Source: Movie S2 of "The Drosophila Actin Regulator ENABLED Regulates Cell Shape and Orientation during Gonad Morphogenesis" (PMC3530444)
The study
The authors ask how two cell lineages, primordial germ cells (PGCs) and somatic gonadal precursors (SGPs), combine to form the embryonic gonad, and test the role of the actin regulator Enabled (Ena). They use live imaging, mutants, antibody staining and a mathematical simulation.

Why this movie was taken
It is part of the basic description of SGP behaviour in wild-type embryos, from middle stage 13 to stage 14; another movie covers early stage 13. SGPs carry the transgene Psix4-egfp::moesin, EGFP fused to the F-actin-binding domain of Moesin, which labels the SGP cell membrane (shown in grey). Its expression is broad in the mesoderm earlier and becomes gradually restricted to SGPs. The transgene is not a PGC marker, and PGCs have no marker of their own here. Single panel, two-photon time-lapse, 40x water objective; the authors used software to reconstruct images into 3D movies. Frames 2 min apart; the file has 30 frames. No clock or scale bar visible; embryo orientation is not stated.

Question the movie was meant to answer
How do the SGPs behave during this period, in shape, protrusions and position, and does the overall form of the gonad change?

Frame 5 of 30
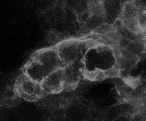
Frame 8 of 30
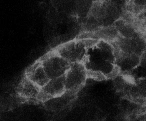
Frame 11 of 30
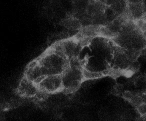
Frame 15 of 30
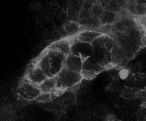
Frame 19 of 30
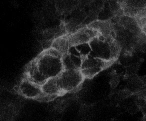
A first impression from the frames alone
SGP spikes enter the darkest spaces, while smooth sheets border the hazier compartments. Seen: short spikes, filaments or comb-like rows project from SGP cortex into the darkest spaces (frames 2-3, 6-9, 13, 17, 22, 24). Most hazier compartments, which are probably PGCs, have smooth curved walls at the same times. Inference: SGPs may switch protrusion type with their surroundings, making filopodia-like spikes where there is free space and flattened sheets where they are wedged against a germ cell. The dark space would then be a fluid- or matrix-filled gap that is explored before it is closed. Caveat: thin spikes are easier to see against a dark space, and PGCs are unmarked.

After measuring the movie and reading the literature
Support-cell fingers grow between unmarked germ cells
In one forming fly gonad, support cells push thin fingers into a dark space, and the three long fingers that could be followed ended as walls between rounded compartments; the space is probably a group of unlabelled germ cells, as the paper says, but this movie has no germ-cell label to prove it.

No movie of this paper labels germ cells live, so what fills the dark space cannot be shown here. The rest concerns one dark space in one gonad, with one similar space in Movie S1.

The fly gonad forms as somatic gonadal precursors (SGPs) wrap the primordial germ cells (PGCs). Only SGPs glow. The first reader saw spikes in the darkest hole and smooth walls around hazier ones, and proposed that SGPs probe a fluid gap with filopodia but lay sheets against germ cells.

The spikes are real, and the published stills show the same structures. The contrast is weak. Over 156 compartment views, spike density is unrelated to darkness (rho -0.03 to 0.01). In frames 1-11 the dark space does have more strong spikes near its wall (0.46 against 0.28 per 10 pixels). Matching contrast removes about half of that; the rest remains unexplained and disappears 2-3 pixels further in. Full-brightness artificial spikes were recovered equally in both classes, about 75%, but the detector missed most of a visible comb in frames 6-7. S1 shows no relation and the ena mutant the reverse.

The gap does not simply close. Three of three long fingers followed by eye became walls between rounded compartments; they were chosen for length, and the fate of the short spikes is unknown. In S1 an open end with cusps became two round compartments. The space, 490-670 pixels, has room for about two late compartments of 115-399 pixels. A lobe test was mixed: two germ-cell-sized lobes in 4 of 8 usable frames, one undivided outline in the other four.

The best account, at about 75%, is a group of touching, unmarked germ cells with SGP protrusions entering the clefts between them. Seen: fingers, and walls forming from three of them. Inferred: that the contents are germ cells, and that spiky and smooth are early and late states of wrapping. Fixed older gonads, where PGC stain fills such holes, support this indirectly.

The paper already reports it: thin protrusions towards the PGCs elongate, branch and connect into a meshwork encapsulating them, with arrows on this rim and prong. Later work describes such extensions too. It does not compare spikes with sheets, but the evidence for that comparison is too weak to count as new. A PGC membrane marker, an extracellular dye and z-stacks would decide it.

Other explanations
1. Fluid- or matrix-filled gap explored by filopodia and then closed (about 12%). For: uniformly dark; one undivided lobe in 4 of 8 frames. Against: divided by walls and not closed; clear areas outside the gonad read 4-5 grey levels against 17-20 inside, though out-of-focus glow could explain this. A thin fluid film around PGCs is not excluded.
2. Switch of protrusion type, spikes toward free space and sheets toward PGC (about 8%, overlaps rival 1). For: residual excess of strong spikes close to the wall in frames 1-11 after contrast matching. Against: no relation over the whole movie or S1, reversed in S3; a single section cannot tell a filament from a sheet cut edge-on.
3. Visibility: explains about half of the early excess, not the spikes themselves.
4. Repeated frames or compression artefact (unlikely): interframe differences are 7.7-13.4 grey levels with none near zero, and Fig. 5 shows the same structures more finely.
5. A dividing or single large cell in the space (about 5%): single outline in 4 of 8 frames; not tested further.

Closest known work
Nearest: PMC3530444, the source (opened). Same movie, same protrusions, assigned to PGC encapsulation. What it lacks: any comparison of protrusion type by neighbour, and here that comparison is unsupported, so nothing firm is left as new.
PMC5127561 (opened by keyword): SGPs send membrane extensions around PGCs from stage 13, shown fixed with PGC and somatic membrane stains; no protrusion types.
PMC12264712 (opened by keyword): says SGPs encyst germ cells with long extensions, citing the source; nuclear marker.
PMC1885258 (opened by keyword): live coalescence; protrusions only suggested.
DE-cadherin ensheathment work is known to me only through the source's ref. 13, not opened.

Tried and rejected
Spike density v darkness: null in S2 and S1, reversed in S3. Relative threshold: slightly more peaks in hazy. Offset/threshold sweep: excess only near the wall at higher thresholds. Lobe splitting: mixed, 4 of 8; frame 1 leaked into neighbours and frames 10-11 picked the wrong region, so these three are dropped. Defect counting on segmentations rejected because compartments merge in frames 12-18. Frame registration gave modest shifts but does not correct focus. Position and brightness cuts chose compartments, so S1/S3 sets include some SGP bodies or outside tissue. Searches found no paper comparing spikes and sheets by neighbour; titles and abstracts only.

